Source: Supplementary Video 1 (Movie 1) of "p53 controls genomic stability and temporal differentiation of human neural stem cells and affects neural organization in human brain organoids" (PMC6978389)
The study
The authors lower p53 with short hairpin RNAs in human neuroepithelial stem (NES) cells derived from induced pluripotent stem cells, and compare them with control-hairpin cells as stem cells and after differentiation into neurons.

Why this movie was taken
It is the control recording for the calcium imaging; a companion movie shows p53-knockdown cells. The cells are NES1 (line AF22) carrying a control hairpin (shCtrl), after 15 days of differentiation without the growth factors EGF and FGF2. They are loaded with the calcium dye Fluo-4, brighter when calcium rises. There is one panel, in false colour; the scale is not explained, but appears to run from black and blue (dim) through green to red and grey (brightest). Cells were kept at 37 °C and imaged at 3 frames per second for 20 min; the video is described as 60 frames per second. The real time per file frame is uncertain, as many frames are repeats. No scale bar or clock. Identified from the caption and file order.

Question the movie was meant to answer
What calcium activity, if any, do control cells show at this stage, in which cells, and how is it related between cells?

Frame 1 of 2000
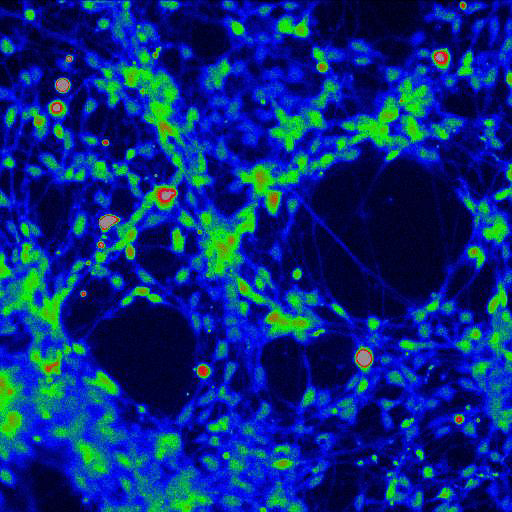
These human neuroepithelial stem cells, two weeks after EGF and FGF2 withdrawal, are probably a mixture of remaining progenitors and young neurons. The cells have gathered into clumps and cords around cell-free gaps, and thin processes, single or bundled, cross the largest gap, as expected of neurites linking neighbouring clusters. Fluo-4 shows no cell-type identity; it reports free cytosolic calcium, which resting cells hold near 100 nM by pumping it out or into the endoplasmic reticulum. Calcium can rise when depolarisation opens voltage-gated channels, when transmitters such as glutamate or GABA (still often depolarising in immature neurons) act, or when IP3 receptors release stores. Sharp, brief rises would suggest firing, slow ones store release, and shared timing synapses, gap junctions or a diffusing signal.

With p53 intact, this culture sets the baseline for the knockdown. At this moment most somata hold low to moderate Fluo-4 signal, higher in the clumps, where stacked cells and out-of-focus light probably add to it. A few isolated, rounded cells are near the top of the scale; they may be calcium-overloaded, dying cells rather than active neurons. Fluo-4 is not ratiometric, so one frame cannot separate high calcium from heavy dye loading; only change over time will reveal activity.

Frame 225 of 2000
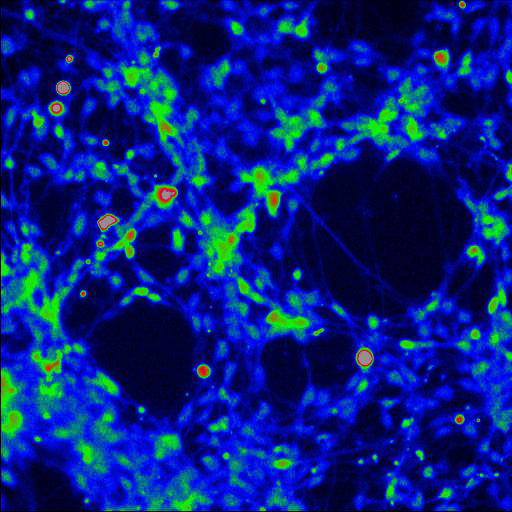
A few cells already raise and clear cytosolic calcium here, while most of the culture holds steady. The clearest is a soma in the cell group bordering the largest gap on the side facing away from the central clump: it starts to rise near frame 60, stays high until about frame 180, and is falling again by frame 225. An elongated soma in the lower culture makes small, repeated transients, with abrupt rises near frames 45, 113 and 145, each followed by a slower decline. Quick rises followed by slow clearance suggest bursts of calcium entry or store release that pumps then remove; repeated firing is possible. These cells do not share their timing, and no wave passes along the cords.

Around them, average Fluo-4 signal fades by about 9%, including in the dense clumps. So widespread and slow a decline is more likely bleaching or dye loss than a coordinated fall in calcium, though a small drift in resting calcium cannot be excluded.

One bright cell near the upper edge dims more than its neighbours, smoothly and without a spike, so it may be clearing calcium or leaking dye. Several rounded cells stay near the top of the scale, and one shifts slightly as if loosely attached. That persistence fits calcium overload or heavy dye loading better than firing, but does not prove they are dying.

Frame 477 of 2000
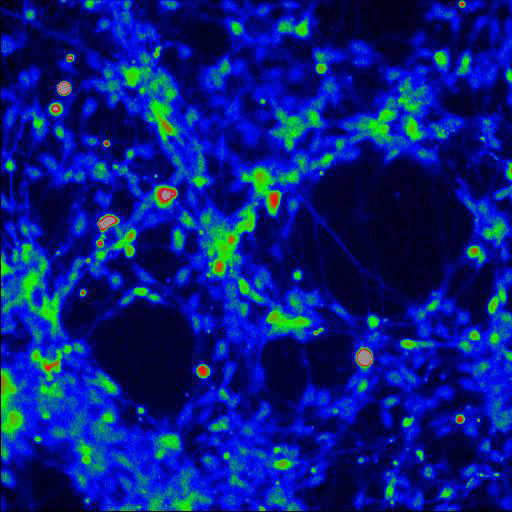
A cell at the lower tip of the central clump switches from quiet to active and raises its cytosolic calcium in a series of abrupt steps. Its soma stays flat until about frame 360, then jumps near frames 361, 413 and 453, each jump complete within a few frames and followed by a partial decline. Because the next event arrives before calcium has been cleared, the transients add up, and the soma ends near the top of the scale. Dye fading cannot explain a rise, and surrounding cells stay sharp and steady, so a focus shift is unlikely.

Steps of this shape suggest repeated pulses of entry or store release, with pumping too slow to clear them between pulses. Bursts of firing opening voltage-gated channels would do this; so would repeated release from stores, since human neural stem cells make spontaneous transients both while dividing and while differentiating, drawing on external calcium and on stores (PMC5671755). The adjoining cells do not follow, so nothing here indicates spread to them through gap junctions or synapses.

The elongated cell in the lower culture keeps making its own transients, near frames 317, 349, 373 and 457, at other moments than the clump-tip cell. The soma beside the largest gap finishes its recovery. The cell near the upper edge keeps dimming smoothly, consistent with slow clearance or dye loss. Most other cells hold steady.

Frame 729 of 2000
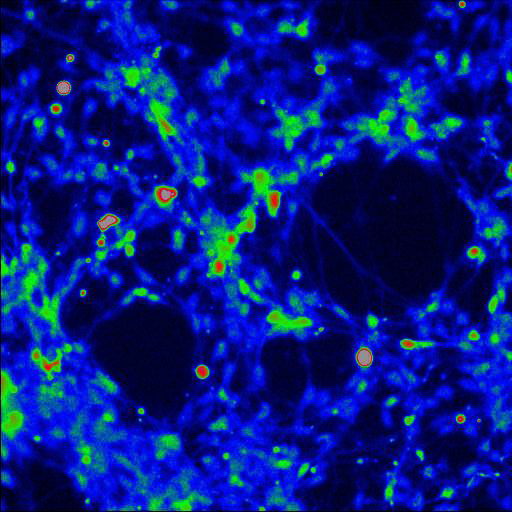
Individual cells are now changing their calcium independently, some rising while others clear. The elongated soma in the lower culture fires off two further abrupt rises, near frames 517 and 541, then stops, and its calcium drains for the rest of the interval with a time constant of about 120 frames. That long, smooth fall is what pumping and reuptake look like once the repeated input ceases. A neighbouring soma begins its own rise near frame 681 and is bright by the end.

An elongated cell with a long, thin process, beside the near-saturated round cell at the edge of the smaller gaps, rises in steps from about frame 560 and stays raised. Its shape suggests a young neuron, though a migrating progenitor is possible. A soma in the cord above the largest gap starts a rise near frame 675 and is high at the end. Near frame 650 some dimmer cells elsewhere rise and recover briefly. These onsets are scattered over tens of frames and across distant cells, which argues against a shared artefact and gives no sign of synchrony.

The clump-tip cell jumps again near frame 501, sags slowly, then jumps near frame 693. Its high level is therefore not a flat plateau but a run of decaying transients that never quite returns to rest.

The small round cell at the upper left keeps dimming, consistent with dye loss or slow clearance.

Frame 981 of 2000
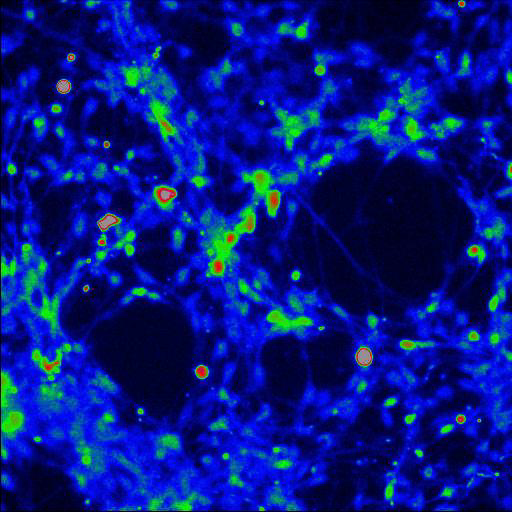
The elongated cell in the lower culture fires again after its long rest, and this time the whole event stands out from a low baseline. Near frame 853 its soma jumps within about four frames, then declines with a time constant of about 160 frames to near its starting level. Its long thin process, running many soma lengths toward the sparser cells, brightens at the same sampled moment. Calcium rising together in soma and a long process is what a spreading depolarisation would do by opening channels along the membrane, and it favours a young neuron; a very fast internal release cannot be ruled out at this sampling.

The clump-tip cell also jumps, near frames 749 and 937, and at the second jump a thin process running back through the clump and far beyond it brightens with the soma. This cell too looks like a young neuron with a long neurite.

Two neighbouring bodies near the course of the lower cell's process, one beside the small bright round cell at the lower right, start rising a few frames before the jump at 853. The larger climbs slowly to a peak near frame 920 and then begins to fall. One near-coincidence with so different a shape does not show coupling. The cell beside the round cell at the smaller gaps peaks near frame 805 and then partly recovers, so its rise was reversible. Most other cells hold steady, without a wave.

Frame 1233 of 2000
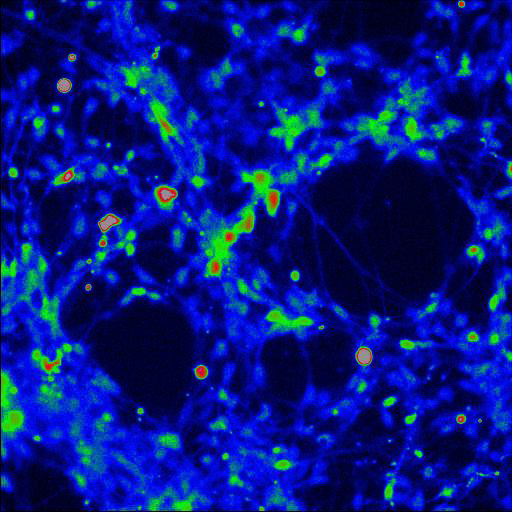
An elongated soma in the sparse region left of the brightest somata slowly loads its cytosol with calcium, while two other cells keep making abrupt transients. The loading cell starts near resting signal at the end of the last interval, rises quickly at first, then more slowly, and reaches a near-saturated core by frame 1233. A smooth climb over some 250 frames differs from the step-like events of the clump-tip and lower-culture cells. It fits sustained entry or store release better than a single burst of firing; its tapered shape allows a young neuron or a progenitor.

The clump-tip cell lets its calcium fall for most of the interval, then jumps again near frame 1205. The elongated lower-culture cell fires near frames 1029 and 1173, with its process visible again. The two do not fire together. In the cells above the largest gap, one soma makes two close transients, near frames 1065 and 1145, and the soma that had risen earlier in the cord peaks a second time near frame 1013 and recovers.

Elsewhere cells are clearing calcium. The cell with the long process beside the round cell dims further, and the elongated soma near the small round cell at the lower right returns to low signal, so its rise was reversible. A tiny round body up and right of the loading cell loses most of its signal late on, probably through dye leakage or a focus shift. Activity stays sparse and mostly confined to single cells.

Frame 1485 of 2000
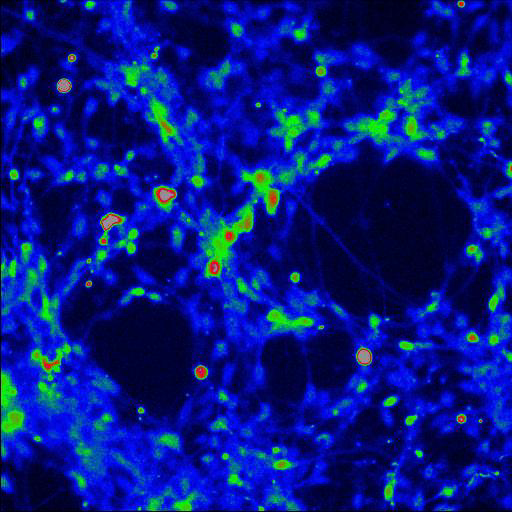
The lower-culture cell makes its largest transient so far, while the elongated soma left of the brightest cells clears its calcium. Near frame 1377 the lower soma jumps to the top part of the scale within two or three sampled frames, its long process brightens with it, and it then decays, with smaller events near frames 1253 and 1433. This repeats the earlier soma-plus-process events, which strengthens the case for depolarisation-driven entry in a young neuron. A small elongated cell farther along the lower edge begins a modest rise a few frames earlier, but it did not respond to this cell's previous transients, so the coincidence is weak evidence for a connection.

The soma left of the brightest cells peaks near frame 1235, then fades smoothly to close to its neighbours' level. Its high calcium was therefore a reversible signal rather than irreversible overload, cleared by pumping and reuptake as entry or release declined.

The clump-tip cell jumps near frames 1269, 1409 and 1477, the last reaching a near-saturated core. These are further pulses on an incompletely cleared baseline, which makes purely passive failure of extrusion unlikely. A slight brightening just before the last pulse also lifts the cell-free gaps, so it is probably light rather than culture-wide calcium.

A soma beside the smaller gaps has a second transient near frame 1309. Cells adjoining the clump-tip cell do not follow it, and most of the culture holds steady.

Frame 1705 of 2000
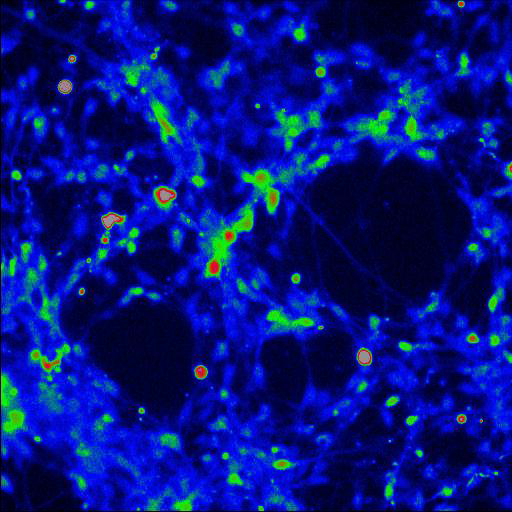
The clump-tip cell clears most of its last surge and then pulses twice more. Its soma falls quickly to about frame 1550, jumps near frames 1557 and 1641, and sags after each, so what looks like a plateau is again a series of transients whose calcium is only partly removed before the next. Pulsed release or entry with slow extrusion explains this better than a constant leak.

The elongated cell in the lower culture follows the same pattern on its own schedule: it drains until about frame 1595, then fires near frames 1601 and 1665, decaying with a time constant of about 165 frames. The two cells share the form of their transients but not their timing, as expected if each is excitable by itself and receives no common drive that can be seen here.

Elsewhere, a small patch in the dense lower-left layer dims and stays low, and an elongated soma at the lower right that had brightened loses its bright core. These declines fit recovery towards resting calcium, though dye fading may contribute. A tiny bright body above the left gap creeps steadily, then slows; it is probably a loosely attached cell fragment rather than a migrating neuron. The irregular bright cell nearby changes outline while staying near saturation, so reshaping and calcium change cannot be separated. Most cells hold steady, with no wave or shared timing.

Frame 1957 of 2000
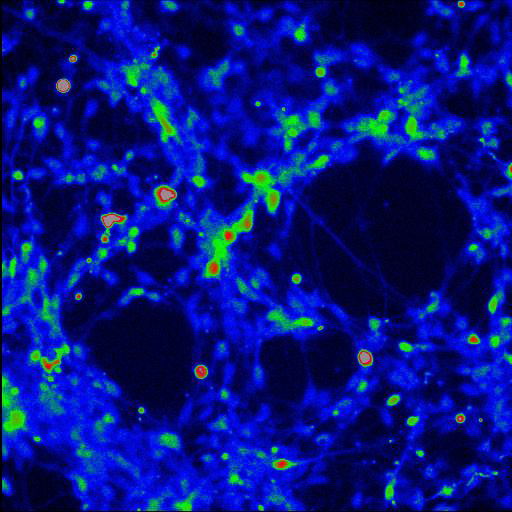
The two most active cells both make a close run of transients that add up. In the clump-tip cell, jumps near frames 1709, 1753 and 1797 build to its highest calcium of the recording so far, with a near-saturated core, and it then clears steadily, with a time constant of about 130 frames, to below its level at the start of the interval. This shows that the cell's pumps and reuptake can still bring calcium down when the pulses pause.

The elongated lower-culture cell fires near frames 1809, 1889, 1921 and 1945, each before the last has been cleared, so its soma reaches the top part of the scale by the end. Its thin process shows more clearly again, as in its earlier events, so calcium has risen in the process as well as the soma. A burst of firing in a young neuron would do this; repeated store release remains possible. The clump-tip cell is falling while this cell climbs, so the two are not driven together.

A compact soma beyond the cell with the long process steps up near frame 1737 and stays raised. A soma just above the smaller gap dims gradually, probably recovering, with some dye fading. The tiny bright body above the left gap keeps creeping, still best read as a loose fragment.

Near its end, this control recording still shows activity in scattered single cells without a wave; synchrony faster than the sampling cannot be excluded.

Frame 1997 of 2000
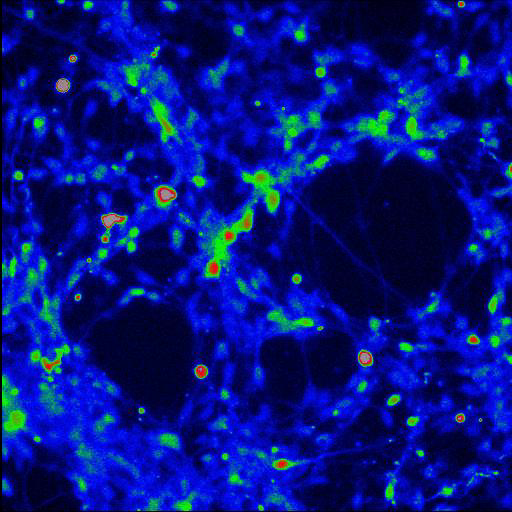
The lower-culture cell clears part of its summed calcium and then fires once more as the recording ends. Its soma declines from frame 1957 to about frame 1989 and jumps back at frames 1993 to 1997, with its long process visible. The high level is thus renewed by separate events rather than held by a constant inflow, and the last one ends too late to show its recovery.

The clump-tip cell gives a small jump near frame 1961 and begins to sag again, so it too remains active. The other cells stay steady, with no new recruitment or wave.

Over the whole movie, two cells with long thin processes make repeated, irregular transients with abrupt rises and slow decays, and a limited number of other cells show one or two slower rises that mostly recover. The first pattern is what young, excitable neurons would produce; the second could come from neurons or progenitors. The two repeatedly active cells do not share timing and no wave crosses the culture, which suggests limited network coupling at this stage. Fluo-4 alone cannot prove which cells are neurons, and very brief or faint events could be missed.

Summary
Cytosolic calcium reflects a balance between entry or store release and pumping or reuptake, and Fluo-4 reports its changes. In this p53-intact culture most cells held that balance, apart from a widespread fading of about 20%, fastest at the start, that is probably bleaching or dye loss.

Two cells were repeatedly active. An elongated soma in the lower culture made about 20 transients from the first frames to the last (for example frames 517, 853, 1377 and 1809). A cell at the tip of the central clump was quiet until about frame 360, then made about 17 (for example 361, 937, 1477 and 1797). Each rise took only about 4 to 12 frames and clearance usually more than 100, so closely spaced events added up into what looks like a plateau. In both cells a long thin process brightened with the soma.

Other cells showed one or two slower events. A soma beside the largest gap rose and fell between frames 60 and 400; one in the cord above that gap rose near 675 and again near 965; an elongated soma left of the brightest cells climbed from about 965 to 1235 and had recovered by 1705. Frame numbers cannot be converted reliably to seconds.

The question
Largely answered for this field. The control cells show sparse spontaneous activity of two kinds: repeated, irregular transients with abrupt rises in two cells with long processes, probably young neurons, and isolated slower rises in scattered cells. The two repeatedly active cells did not fire together, their close neighbours generally did not follow, and no wave appeared, suggesting weak coupling. Single near-coincidences between the lower cell and cells near or beyond its process (frames 853 and 1377) were not repeated at its other events. In other human neural stem cells, more than half of both proliferating and differentiating cells show spontaneous transients (PMC5671755), so activity alone does not identify neurons. No blocker here tests firing or synapses.

The companion knockdown recording shows many more repeatedly active cells: the same criterion for abrupt rises found about 440 events at about 200 places there, against 50 at 33 places here, some of them moving fragments. This is one field per condition, with cell numbers and colour scale not matched.

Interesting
Soma and long process rose in the same sampled frame during the transients of both active cells (compare frames 849 and 853, or 1373 and 1377). This favours depolarisation spreading along a neurite and opening calcium channels over slow diffusion from the soma. I am fairly sure of the joint rise, less sure of the cause. Tetrodotoxin, voltage-gated channel blockers, faster imaging and later staining for a neuronal marker would test it.

The clump-tip cell began abruptly after a silent first sixth of the recording and then kept going. It may have become excitable, gained an input or been stressed by imaging; this is a guess. Simultaneous patch recording, or a repeat with less light, would help.

The smooth ramp and recovery of the soma left of the brightest cells (frames 965 to 1600) looks unlike the abrupt events. Sustained store-operated entry is one possibility; removing external calcium, emptying stores with thapsigargin or blocking Orai channels would test it.

